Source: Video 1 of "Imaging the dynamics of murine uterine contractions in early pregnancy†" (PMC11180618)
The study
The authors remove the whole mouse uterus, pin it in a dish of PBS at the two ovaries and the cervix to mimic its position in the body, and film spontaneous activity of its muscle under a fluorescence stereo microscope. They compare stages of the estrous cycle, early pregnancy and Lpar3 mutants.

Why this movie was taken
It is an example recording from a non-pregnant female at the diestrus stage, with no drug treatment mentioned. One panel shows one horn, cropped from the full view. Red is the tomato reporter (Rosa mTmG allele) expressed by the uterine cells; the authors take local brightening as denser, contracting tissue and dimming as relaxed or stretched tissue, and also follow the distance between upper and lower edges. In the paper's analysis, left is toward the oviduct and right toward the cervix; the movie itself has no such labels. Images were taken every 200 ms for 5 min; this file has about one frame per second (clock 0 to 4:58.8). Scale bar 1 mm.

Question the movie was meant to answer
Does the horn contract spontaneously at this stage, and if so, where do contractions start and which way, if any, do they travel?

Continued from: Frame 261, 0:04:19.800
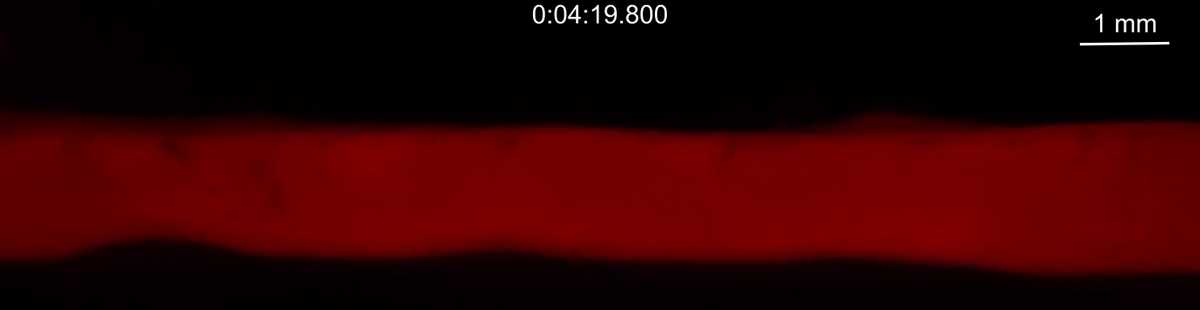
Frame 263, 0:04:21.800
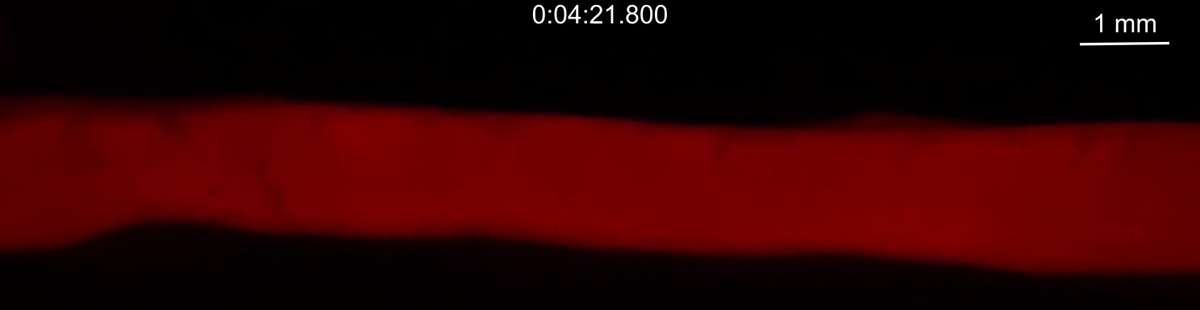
The quiet ends with a rapid bend rather than a new travelling contraction. In 2 s the oviductal half of the horn rises, by about 0.25 mm beside the older ring and 0.15 mm at its oviductal end, slightly faster in the second half, while the waist's cervical end and the wide segment barely move. Upper and lower edges travel nearly together. The older ring keeps its calibre of about 1.37 mm, so its shallower look is mostly tilt. The newest ring opens by about 0.04 mm, a small step but far quicker than its slow drift over the previous 38 s, so its circular muscle may be starting to yield.

Longitudinal muscle contracting unevenly around the tube could produce this bend, as could release of opposing strain or pull from uterus outside the view. A surface mark above the ring rises with the wall and hardly slides along it, so the tissue is swinging rather than being drawn lengthwise yet. No tomato front advances along the horn.

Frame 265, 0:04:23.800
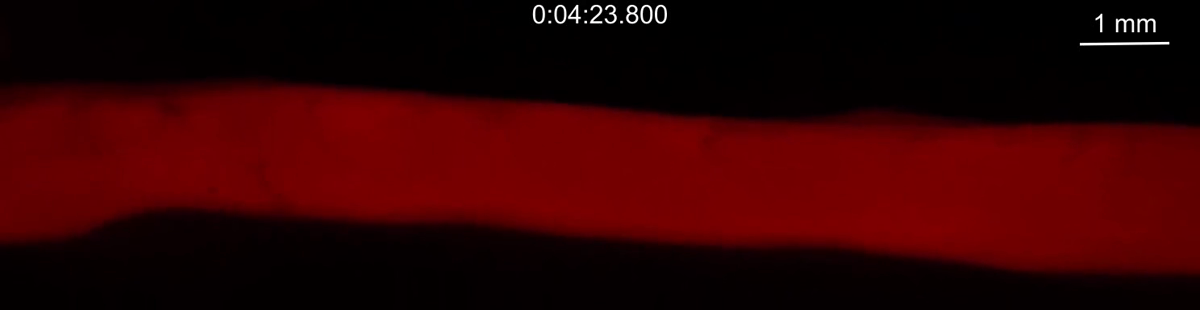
The horn is now shortening between its oviductal end and the waist as the bend spreads toward the cervix, and the newest ring keeps opening. The oviductal half rises another 0.1 to 0.2 mm, slowing in the second half, while the waist rises about 0.1 mm. Upper and lower edges still move largely together. A mark in the waist slides about 0.1 mm toward the oviduct, but marks at the oviductal end and near the older ring barely move, so tissue between them shortens by roughly 0.1 mm. This favours active longitudinal pull over simple recoil, although out-of-plane tilt could foreshorten it.

The newest ring widens by another 0.05 mm at its narrowest and slightly more on its oviductal side. Its circular muscle is probably relaxing, though shortening of the tube would also push the wall outward, and displaced fluid could fill it.

Waist tissue slides past the nearly stationary flap on the upper edge, as expected if this is loosely attached mesometrium.

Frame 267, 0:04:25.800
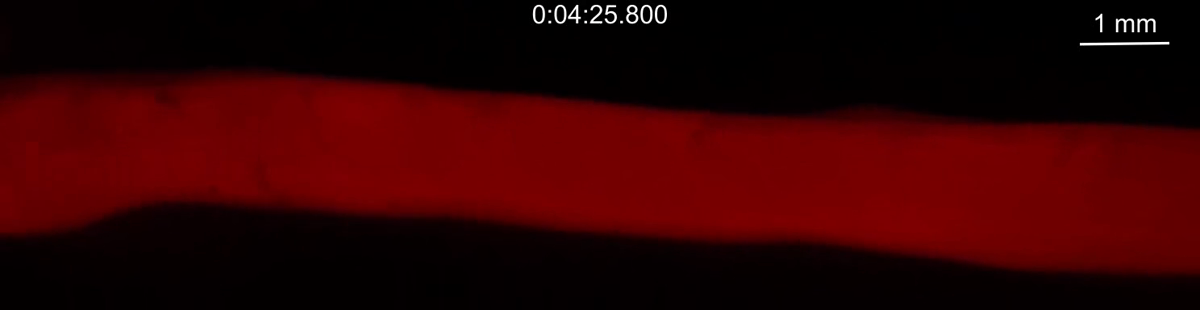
The horn keeps bending and shortening lengthwise while its newest ring opens further, and no new travelling contraction starts. The oviductal half rises another 0.1 mm or so, slower than in the previous 2 s but without stopping, and the wide segment hardly rises. The ring's narrowest part widens by another 0.05 mm, a steady 0.025 mm/s, so its circular muscle is probably releasing rather than holding force.

A waist mark slides about 0.1 mm toward the oviduct, while a mark near the oviductal end moves about 0.03 mm along the horn. Uneven sliding like this supports shortening between them, probably by longitudinal muscle, although tilt could still contribute. A mark in the wide segment and the gradual lower-edge step beside it also slide 0.1 to 0.15 mm oviductally, so tissue there is being drawn along and the step's shift needs no relaxation. Longitudinal pull and circular release therefore go together here, and the shortening itself may help to widen the tube.

The flap on the upper edge again stays nearly in place as waist tissue slides past, which fits attached mesometrium.

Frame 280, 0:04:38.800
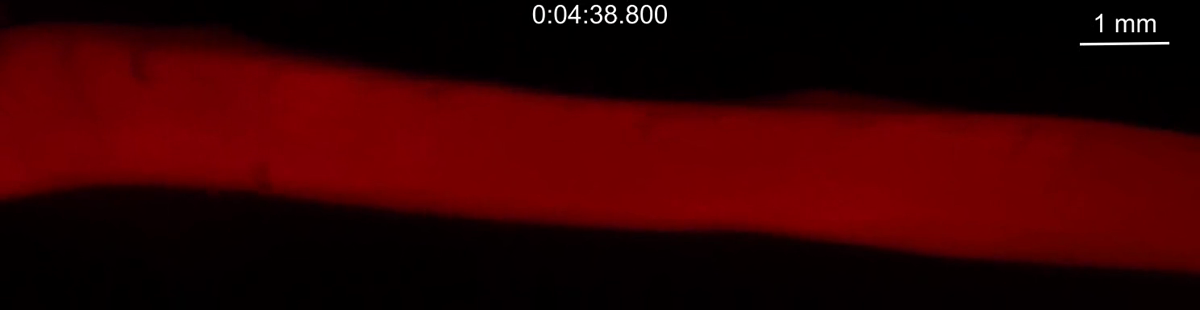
The horn keeps bending and sliding toward the presumed oviduct, while the newest ring finishes opening and disappears as a constriction. Over 13 s its upper wall rises about 0.5 mm, its lower wall only 0.2 mm, and calibre opens from about 1.35 to 1.6 mm. The widening is fastest in the first half and the rise slows, as expected if circular relaxation accompanies a bend nearing balance. The upper rim is soft and the crease above the ring lengthens, so rolling of the tube could exaggerate the opening.

Longitudinal muscle probably shortens the oviductal half further: the crease above the ring slides about 0.3 mm oviductally and the waist mark 0.6 mm, so tissue between them shortens by another 0.3 mm. Tomato brightens along this part even as it widens, which would fit tissue packed together lengthwise, though the horn's new position under the light could contribute. A mark in the wide segment follows by roughly 0.4 mm, so cervical tissue is probably being drawn along, although pull from outside the view remains possible. The lower-edge step moves with the waist mark, so it need not be new relaxation. The flap on the upper edge now travels about 0.5 mm too, as attached tissue would once its slack is taken up.

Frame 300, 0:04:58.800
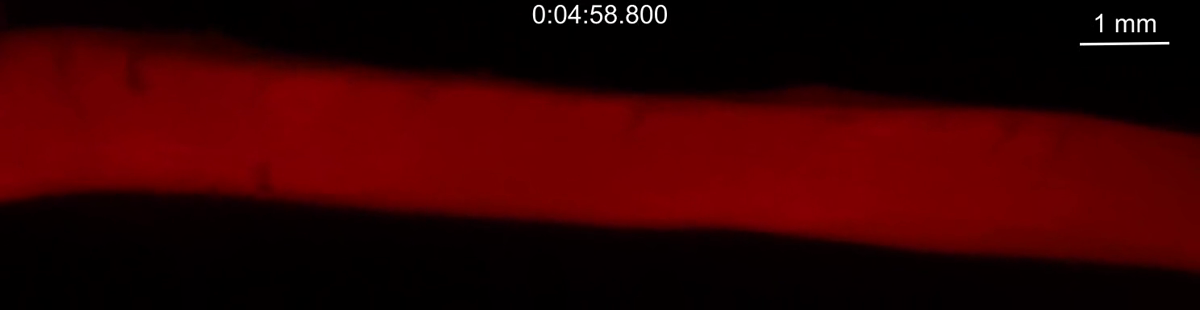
The lengthwise pull on the horn dies away and the bend begins to reverse, while its circular muscle starts no new contraction. The crease and the waist mark slide another 0.1 mm or so toward the presumed oviduct, then stop between about 4:45 and 4:52. The oviductal part then sinks by roughly 0.07 mm as the waist rises by a similar amount, mostly late. Longitudinal muscle has probably stopped shortening further and is starting to ease, although pull from outside the view could also change. Surface creases sharpen as the tube moves, perhaps by folding or a focus shift.

The opened ring stays near 1.7 mm, supporting earlier circular relaxation, though rolling remains possible.

Over the recording, then, this diestrus horn contracts spontaneously at several sites. Its fronts creep both ways, typically at a few hundredths of a millimetre per second, and fade locally; none sweeps the visible horn. That would fit weak coupling, but mechanics alone cannot establish it.

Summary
The isolated horn generates its own movement, presumably as circular muscle narrows the tube and longitudinal muscle shortens or bends it. A sustained contraction at the waist was already under way at 0:00. Its cervical front crept outward at up to about 0.04 mm/s until about 1:10, while its oviductal edge was largely carried by sliding tissue. A separate neck moved toward the presumed oviduct, about a third of the way by sliding, and relaxed after 1:20. The cervical front stalled and faded by 1:55, although the waist held tone for longer.

From about 1:45 a new contraction ran from beside the oviductal neck toward the presumed cervix, at about 0.07 mm/s near 2:00, and stalled around 2:29. Another built at the oviductal end, advanced cervically from about 2:45 to 3:42, and softened by 4:20.

Bends at 1:10–1:40 and after 4:20 came with shortening between surface marks in the oviductal half, by about 0.5 and 0.6 mm. The last ring opened steadily from the start of the second bend until 4:39, probably by relaxing, though rolling and lengthwise shortening could exaggerate this. The bend began to reverse by the end.

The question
The movie answers this partly. Spontaneous contraction is clear: wall narrows as tomato fronts advance farther than surface marks slide (0:00–1:10, 1:45–2:29, 2:52–3:42). Direction is mixed. The waist's cervical front travels cervically and the first neck oviductally; the two later contractions travel cervically. Each fades locally, and none sweeps the visible horn. The authors' legend likewise describes several origins and no directional bias.

Origins are less certain. The first contractions predate filming. The later two become visible beside the oviductal neck and at the oviductal end, but sliding and bending blur their exact starts, and activity outside the crop is unseen. Anatomical direction relies on the paper's convention, and one horn cannot define diestrus.

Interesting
First, force outlasts recruitment: the waist stays near 1.3 mm after its front stalls (1:16–1:55), and both later rings stay narrow after their fronts stop. This could mean prolonged calcium signals or slow relaxation. I am fairly confident of the pattern, not the cause; simultaneous calcium and diameter imaging would test it. These fronts are also far slower than electrical activity in the non-pregnant rat horn, about 1.6 to 5.4 mm/s (PMC10973447), so they may reflect stepwise recruitment.

Second, neighbouring muscle reverses direction: contraction moves oviductally before 1:10, then cervically from 1:45. Pacing sites may shift, or refractory patches may steer excitation. My confidence is fairly high, because both movements exceed the slide of nearby marks. Electrode-array mapping, local stimulation and gap-junction block could separate the causes.

Third, the horn shortens and bends while circular wall is opening (1:16–1:46, 4:20–4:39), and lengthens while a ring tightens (2:04–2:42). The layers may be partly independently controlled, as reported in pregnant rabbit uterus (PMC6882407), although mouse myometrium has a mesh-like layer joining them (PMC7237439). Simple conservation of tissue volume could also couple length and width. My confidence is low to moderate, since pull from outside the view or recoil could bend the horn. Layer-resolved calcium imaging with tracked surface beads, a whole-horn view and a force sensor at the pins would test this, and show when rolling distorts edge-distance measurements.

